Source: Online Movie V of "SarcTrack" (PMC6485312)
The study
The authors wrote software that tracks fluorescently tagged sarcomeres in videos of beating cardiomyocytes made from human induced pluripotent stem cells, and tested it with drugs and a gene variant.

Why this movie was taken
It belongs to the drug tests. Small clusters of living cardiomyocytes, day 30 of differentiation, carry GFP on their own titin gene (TTN-GFP, green), which marks the Z-discs, the borders of each sarcomere. They were given MYK-461, a small molecule that acts directly on myosin. Fluorescence microscopy, 100x objective, 32-37 °C. The printed label gives the dose: 0 µM in the first frame, 10 µM in the last; the file seems to join clips of different doses and different fields, but the doses between are not known. In general, plates were left 1 h after dosing, and clips were 5 s at 30 or more frames per second. Playback speed is not stated; whether these cells were electrically paced is unsure. No scale bar.

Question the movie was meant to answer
Does MYK-461 change how the sarcomeres move during beating, and does this depend on dose?

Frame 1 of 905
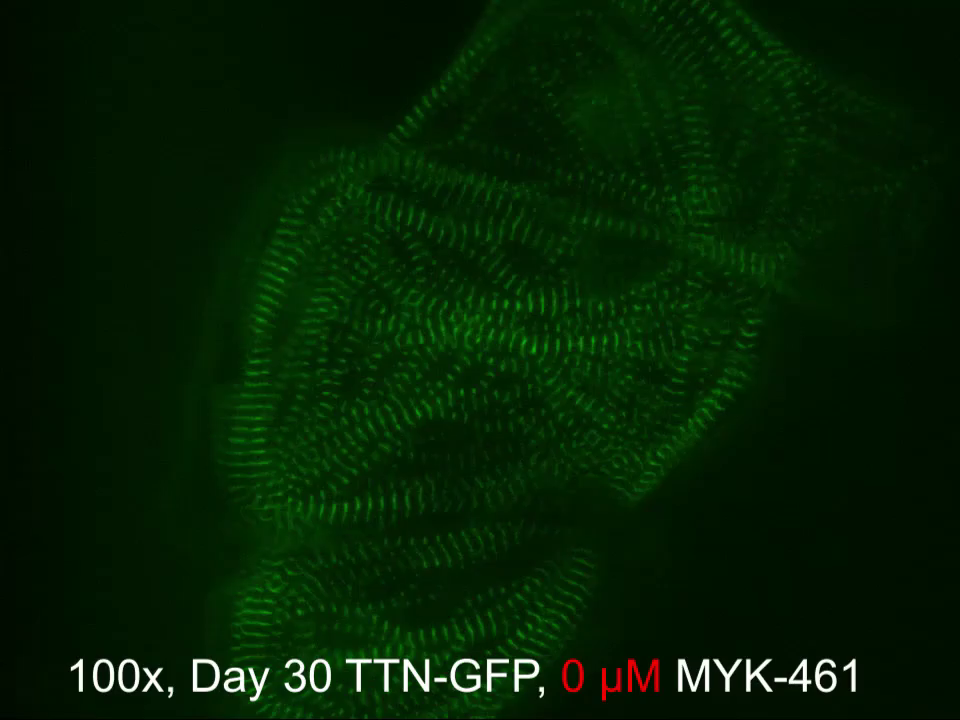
These human cardiomyocytes are packed with myofibrils, chains of sarcomeres in which each TTN-GFP stripe is a Z-disc and the gap to the next stripe is one sarcomere. Titin runs from Z-disc to mid-sarcomere as a molecular spring, and the tag reports its Z-disc end. In a normal beat, an action potential raises calcium, troponin and tropomyosin uncover actin, and myosin heads pull the thin filaments inward, drawing neighbouring Z-discs together. As calcium falls, the heads detach, and titin and the cell's attachments help restore length. MYK-461 (mavacamten) is known from other work to slow cardiac myosin's ATPase and hold heads in an off state, so the experiment asks whether Z-disc excursions shrink as dose rises, with the motor targeted directly rather than the calcium signal.

Here, at 0 µM, the contractile machinery is well assembled but immature in layout. Along the cell margins, myofibrils lie side by side in register, giving wide, evenly spaced Z-discs, probably because tension is carried along those edges. In the interior, thinner myofibrils with short Z-discs run in several directions, so these cells should shorten along several axes, unlike a rod-shaped adult cardiomyocyte. One still cannot show whether they are contracted or relaxed; this is the undrugged baseline.

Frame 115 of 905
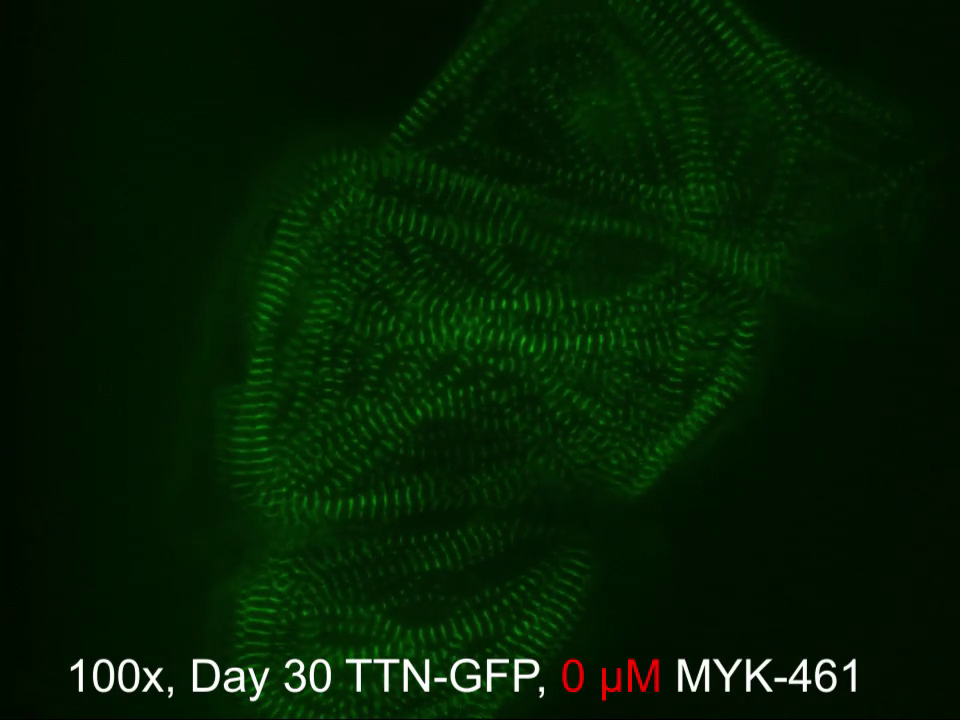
The undrugged cells are beating: myosin pulls Z-discs together, then the myofibrils return to almost exactly where they started. The current frame catches a second beat near its peak. Z-discs sit closer along most myofibrils, by about 4% in the typical well-striated region and up to about 8%, the lower corner of the central cell has drawn inward, and the neighbouring cell below has shifted with it. The first beat began near frame 29, peaked near 41 and was over by the mid-50s; this one began near 107. The two peaks have nearly the same configuration, so this is cyclic contraction rather than drift, and the first frame can now be read as near-relaxed.

The faithful return suggests elastic recoil, probably from titin, compressed cytoskeleton and substrate attachments, once calcium falls. Shortening is modest and uneven: Z-discs travel about 30% of a sarcomere on average because small shortenings add up along the cell, and myofibrils running in different directions probably pull against one another and against anchored edges. The joint movement of neighbours fits electrical coupling or pacing, though mechanical tugging could contribute. The onsets are about 78 frames apart, roughly 2.6 s if the clip plays at 30 frames per second, a slow rhythm.

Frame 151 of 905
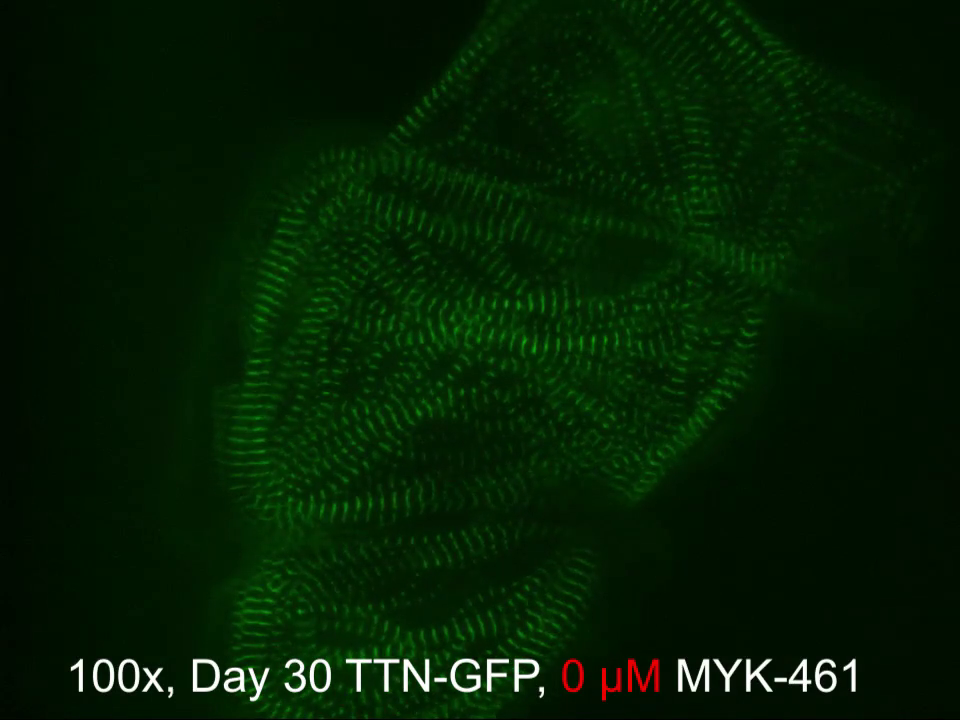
The undrugged cardiomyocytes are relaxing from the beat caught last time. The corner of the central cell that had been drawn in has moved back outward, and the neighbouring cell below has spread at both its side margin and its free tip. The same Z-discs remain in the same order, so the cells lengthen by sliding filaments back apart within existing sarcomeres, not by rearranging their myofibrils.

Most of the recovery seems to come early, followed by a longer spell with little further movement. That fits a diastolic pause, with calcium probably pumped back into the sarcoplasmic reticulum or extruded, thin filaments switched off and few myosin heads attached. A small, brief twitch between samples could be missed. This rested length is the reference for judging MYK-461: weaker force generation should reduce departures from it, even if calcium still cycles.

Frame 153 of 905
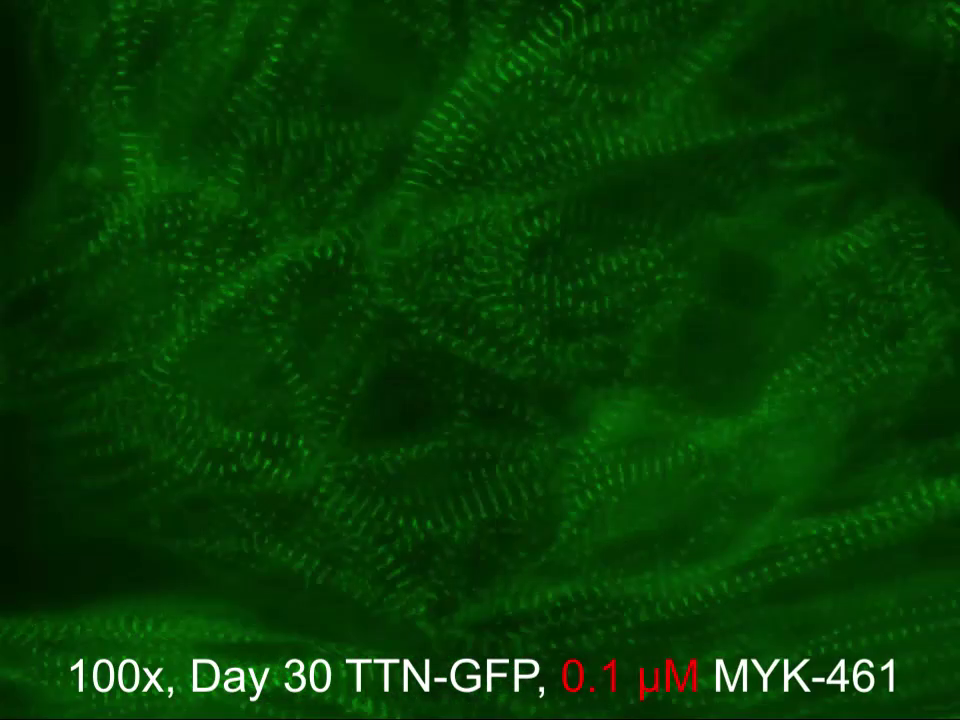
These are different cardiomyocytes, now at 0.1 µM MYK-461, so the changed layout is not a response unfolding in the cells we had been following. The new cells keep their contractile architecture: TTN-GFP still marks regularly repeating Z-discs, in long parallel myofibrils along some cells and in thin, curving ones around dark, rounded areas that are probably nuclei. That fits a drug expected to change what myosin heads do rather than take sarcomeres apart.

The Z-discs look shorter and more dotted than before, but these cells are more crowded. Titin signal from overlapping, out-of-focus cells probably adds the haze, so this should not be read as drug damage.

In other work, mavacamten half-inhibits cardiac myosin ATPase at a few tenths of a micromolar, so here many heads should still be able to generate force, and I would expect beating to be only partly weakened. No contraction can be judged yet; these cells' own movement must show it, and differing myofibril layout limits direct comparison with the baseline.

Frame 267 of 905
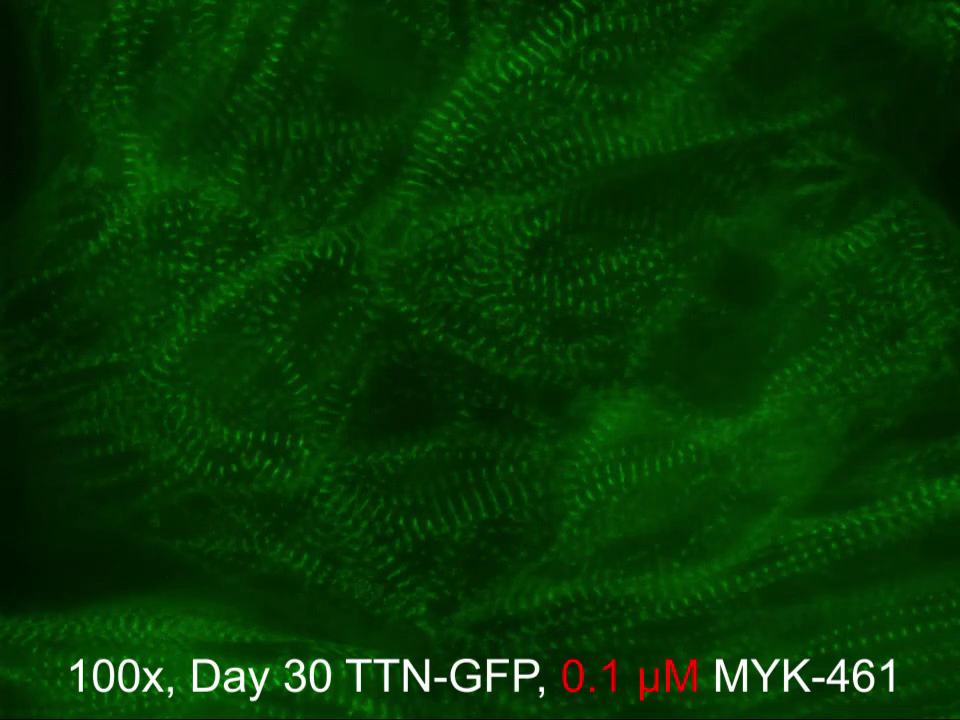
The cardiomyocytes still contract at 0.1 µM MYK-461. One full beat falls within the interval: Z-discs start moving near frame 197, reach their greatest excursion around 211 and are nearly back by about 221, leaving the current frame in the starting layout. The strongest pull is in the middle of the cluster, where the curving margin of the cell with whorled myofibrils slides by up to about four-fifths of a sarcomere and its brighter neighbour is drawn toward it. Another group of myofibrils moves strongly at the cluster's edge. Enough myosin heads remain available to pull once calcium rises, and recoil still resets the cells.

The beat reaches most of the cluster, but gently in many places. Z-discs travel about 18% of a sarcomere on average, against about 30% in the undrugged cells. Spacing closes by 4–5% only in the most active regions and by less than 1% in the typical one, so much of the motion is probably tissue being carried by stronger neighbours. That fits a weakened motor, though these are different, more crowded cells with myofibrils pulling in opposing directions. In human ventricular myofibrils, 0.1 µM left about 80% of maximal force (PMC8077167), so a partial loss is plausible.

Z-discs now look crisper without any lasting rearrangement, so part of their earlier dotted appearance was probably video encoding just after the cut.

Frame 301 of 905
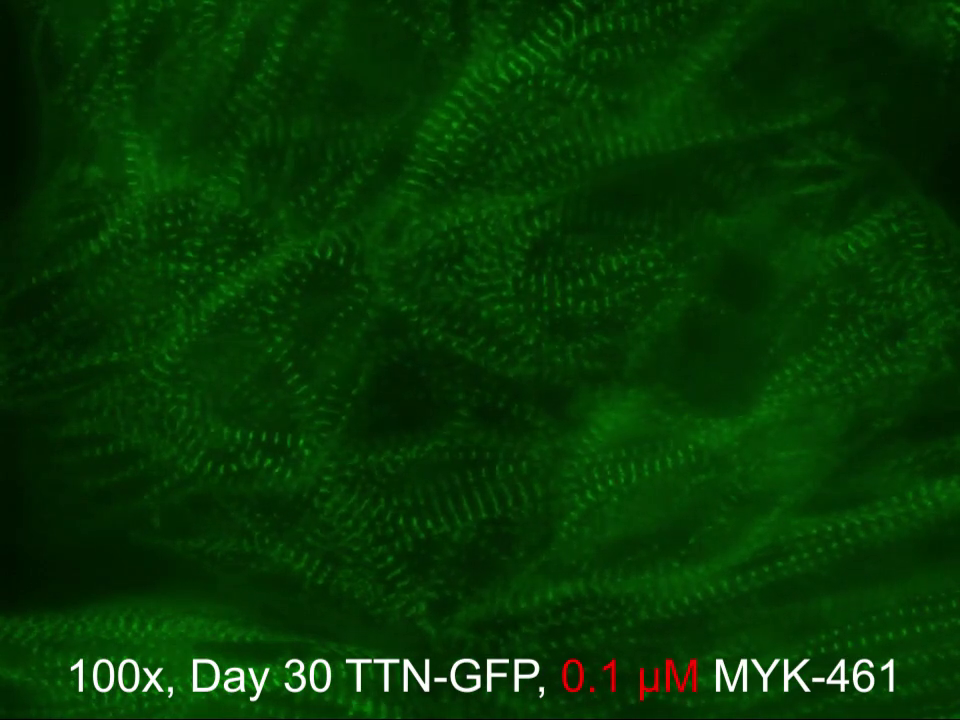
The cardiomyocytes at 0.1 µM MYK-461 beat a second time in this interval. From about frame 275 the myofibrils leave their resting layout, reach their greatest excursion near 291, and are almost home at the current frame, with the last part of relaxation still under way. The same places lead as before: the curving margin of the whorled cell in the middle of the cluster slides toward the upper neighbour, and the brighter cell beside it is drawn in.

The excursion is as large as in the first beat, about 18% of a sarcomere on average, and its pattern is almost identical. The pattern is therefore probably set by how these myofibrils are laid out, anchored and connected, not by chance differences from beat to beat. The peaks are about 80 frames apart, close to the undrugged rhythm, so at this dose the cells' excitation still drives contraction regularly; it is the size of the movement that looks smaller.

Relaxation is nearly complete by the end, so titin, attachments and calcium removal still restore length. Some thin myofibrils in the upper part of the cluster look softer, but their Z-disc order persists, so slight defocus or video encoding is likelier than sarcomere loss.

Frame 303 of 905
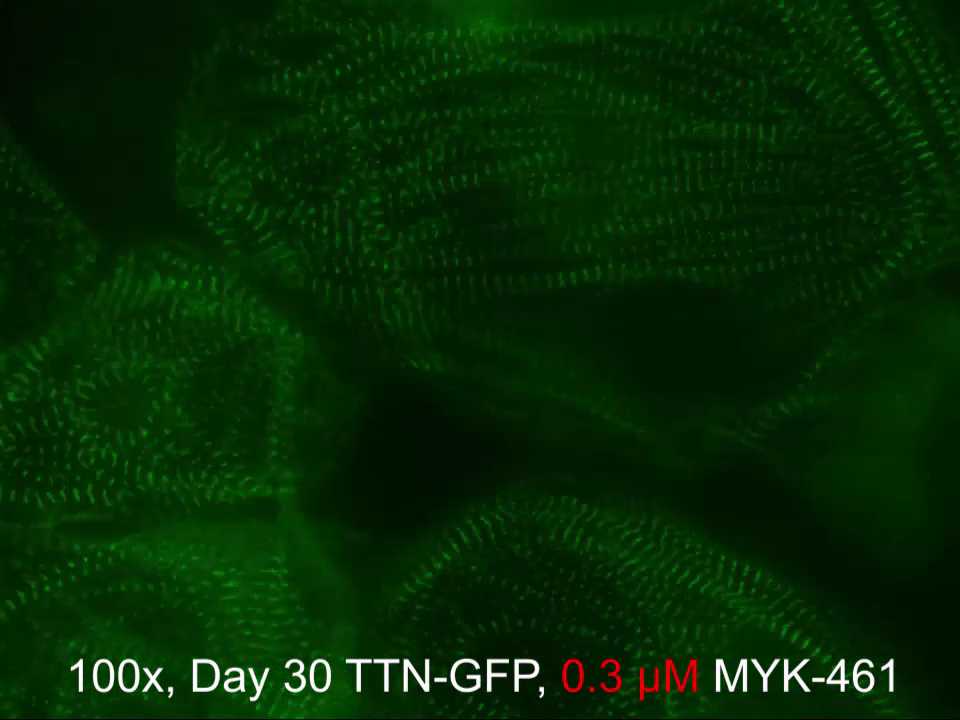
These are different cardiomyocytes again, now at 0.3 µM MYK-461, so the changed layout is not a drug response in the cells we were following. Their sarcomeres remain assembled. TTN-GFP Z-discs repeat along many near-parallel myofibrils in the large upper cell, along a curved band at the margin of the lower cell, and around a dark, probably nuclear area in the cell at the side. Ragged Z-discs here probably reflect video encoding just after the cut.

In other work, this dose lies near the range that half-inhibits cardiac myosin ATPase, so I would expect a weaker beat than at 0.1 µM but not a silent one. Layout matters too: in the upper cell, shortening should add up along one main axis rather than cancel, so whole-cell movement could look large even if each sarcomere shortens less. Z-disc spacing within a sarcomere is therefore the fairer measure. Contraction cannot yet be judged.

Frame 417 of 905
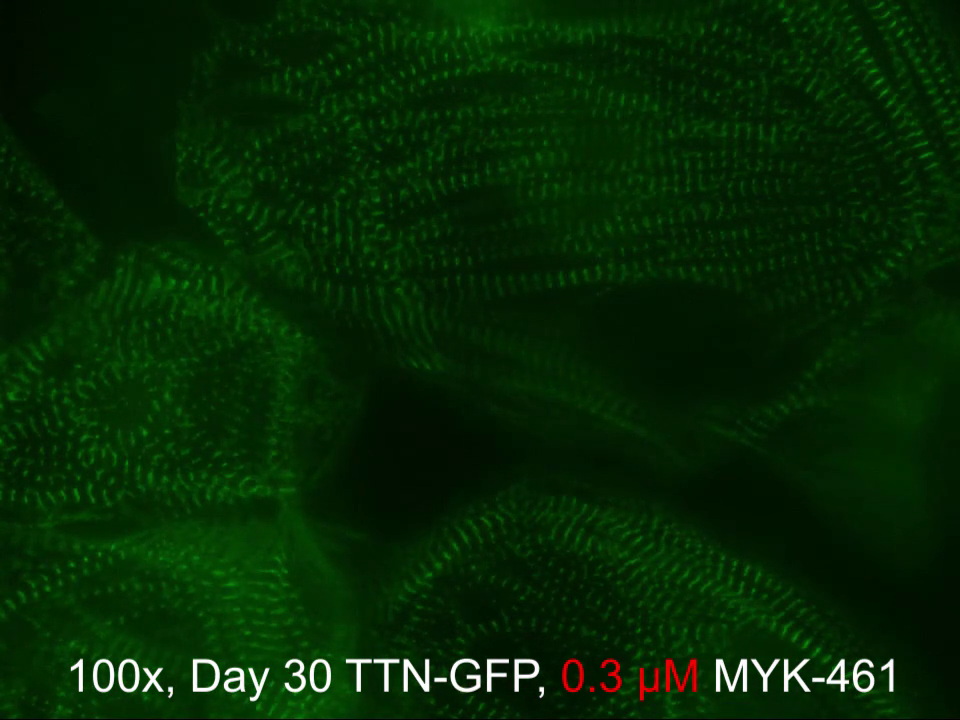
The cardiomyocytes at 0.3 µM MYK-461 are beating, but weakly. Two brief contractions pass within the interval, peaking near frames 319 and 373 and each over within about 20 frames, and the current frame falls in the pause after the second. In the large upper cell both ends draw toward the middle, as aligned myofibrils shortening along one axis should make them do. Where the two cells at the side of the cluster meet, the Z-disc row along the upper cell's edge slides by about a quarter to a third of a sarcomere and comes back. The margin of the lower cell shifts too.

Z-discs travel only about 11% of a sarcomere on average, against about 30% in the undrugged cells and 18% at 0.1 µM. Spacing closes by about 4% in the most active regions but hardly at all in the typical one. The likeliest account is that calcium still triggers each beat but fewer myosin heads can pull against titin and the attachments; different cells at each dose keep that an inference.

The beats do not come more rarely. They are about 54 frames apart, somewhat closer than before, so the loss is in how far the sarcomeres move and not in how often the cells fire. The sarcomeres remain intact, and the Z-discs have sharpened, supporting encoding as the cause of their earlier raggedness.

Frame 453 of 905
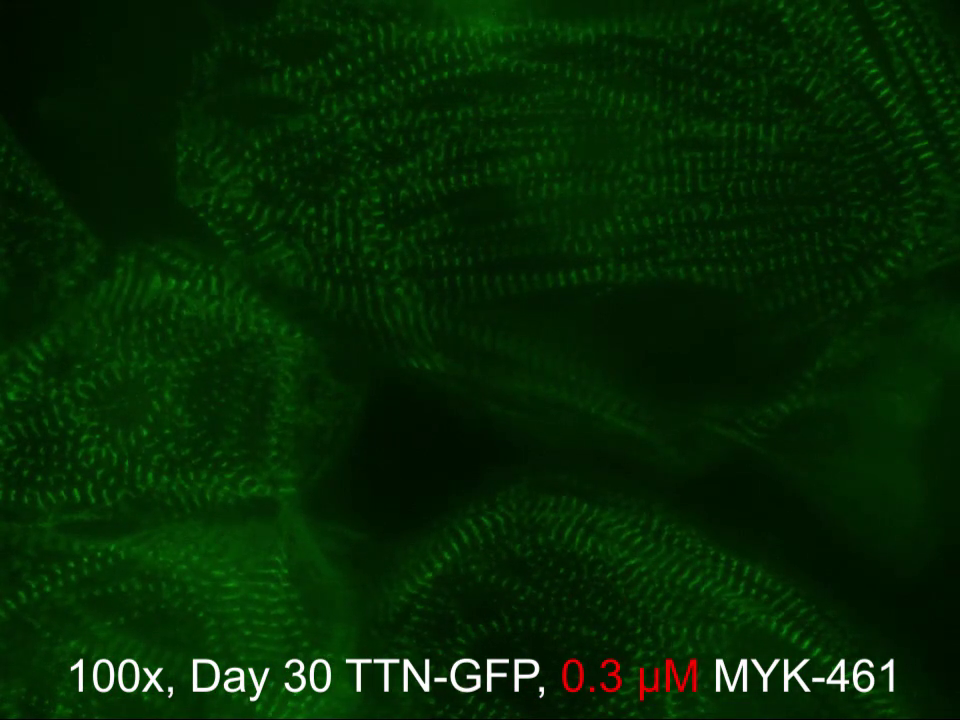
The cardiomyocytes at 0.3 µM MYK-461 contract a third time. Movement begins near frame 419, is greatest around 427–431 and has ended by about 440, so the current frame shows the cells relaxed again. The motion follows the same pattern as the two earlier beats: the ends of the large upper cell draw inward, and the Z-disc row along the boundary between the two side cells slides and returns.

The excursion again averages about 11% of a sarcomere, so the beat is small but steady from one cycle to the next. A motor with fewer available heads, driven by a regular trigger, would behave this way; failing excitation would be more likely to drop beats. The interval since the previous peak, about 55 frames, matches the one before it. Calcium is not reported here, so the regular trigger is inferred from the regular movement.

Between beats the Z-discs return to the same order and spacing, so titin and attachments still restore length, and nothing suggests sarcomere breakdown.

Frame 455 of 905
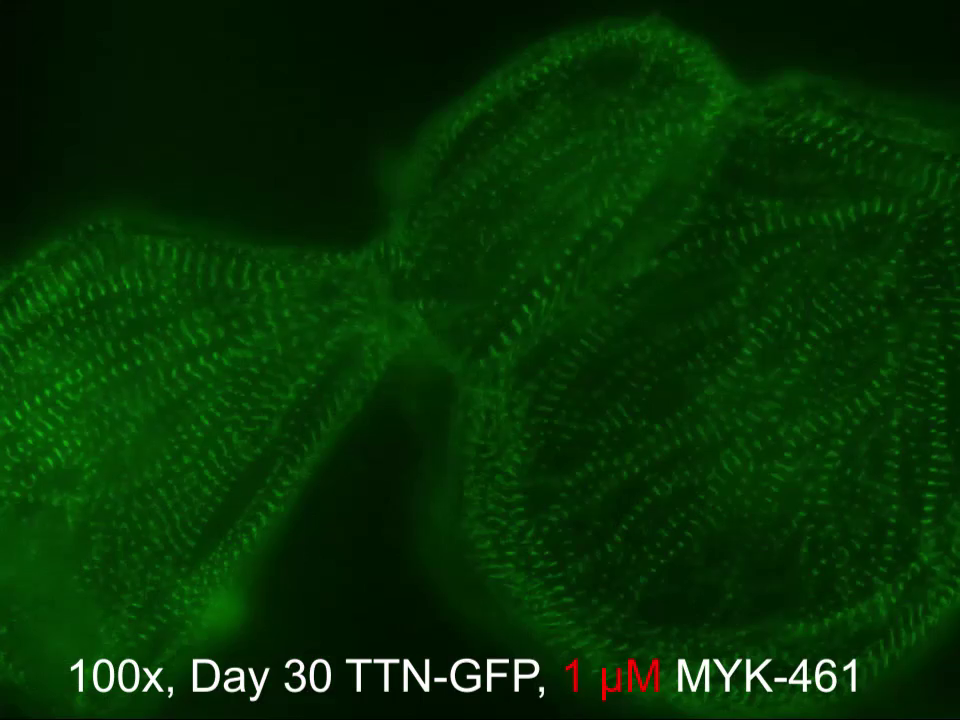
These are different cardiomyocytes, now at 1 µM MYK-461, so the new layout is not a response unfolding in the 0.3 µM cells, which went on beating weakly to the end of their clip. Sarcomeres remain assembled at this higher dose. TTN-GFP Z-discs repeat along myofibrils that converge toward the tapered end of one cell, and along the curved margin and crossing interior bundles of the large rounded cell.

The tapered cell meets its neighbours at a narrow contact, where its myofibrils probably pull on cell-cell junctions. Shortening along that converging array should add up and tug the contact, making it a sensitive place to look for residual force.

This dose is above the range that half-inhibits cardiac myosin in other work; in human ventricular myofibrils 1 µM left about a sixth of maximal force (PMC8077167). I would expect few heads to be available and little Z-disc movement, even if calcium still cycles. Intact striation cannot show that: it reports assembly, not motor activity, and contraction cannot yet be judged.

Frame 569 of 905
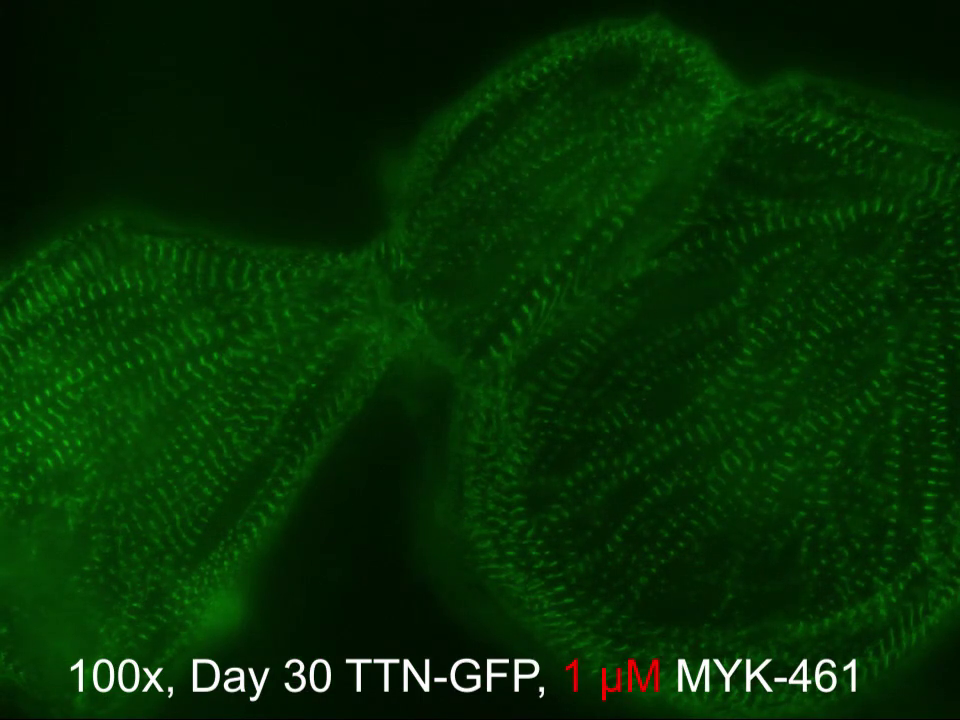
The cardiomyocytes at 1 µM MYK-461 still twitch, but the movement is now small enough to miss by eye. One twitch is already under way as the clip opens, peaking near frame 463, and another peaks near 523; the current frame is at rest. In the tapered cell the motion comes in two steps. First the broad end farthest from the neighbours shifts, then a few frames later the converging myofibrils near the narrow contact are pulled back toward the cell body by about a tenth to a sixth of a sarcomere, while Z-discs nearer the broad end move toward them. Opposed movement onto one stretch is what local shortening should produce, so some myosin heads there still pull.

Across the whole field Z-discs travel only about 4% of a sarcomere, roughly an eighth of the undrugged excursion, and the interior of the large rounded cell hardly moves. With motion falling at each dose from 0 through 0.1 and 0.3 to 1 µM, a graded loss of available heads is the simplest account, although each dose shows different cells. The peaks are about 60 frames apart, within the range of the earlier rhythms, which argues against lost excitation.

The tapered cell keeps its inward-curving free edges between twitches, so its shape does not depend on strong beating. Adhesions, passive titin tension and non-muscle myosin, which mavacamten is not designed to target, probably maintain it.

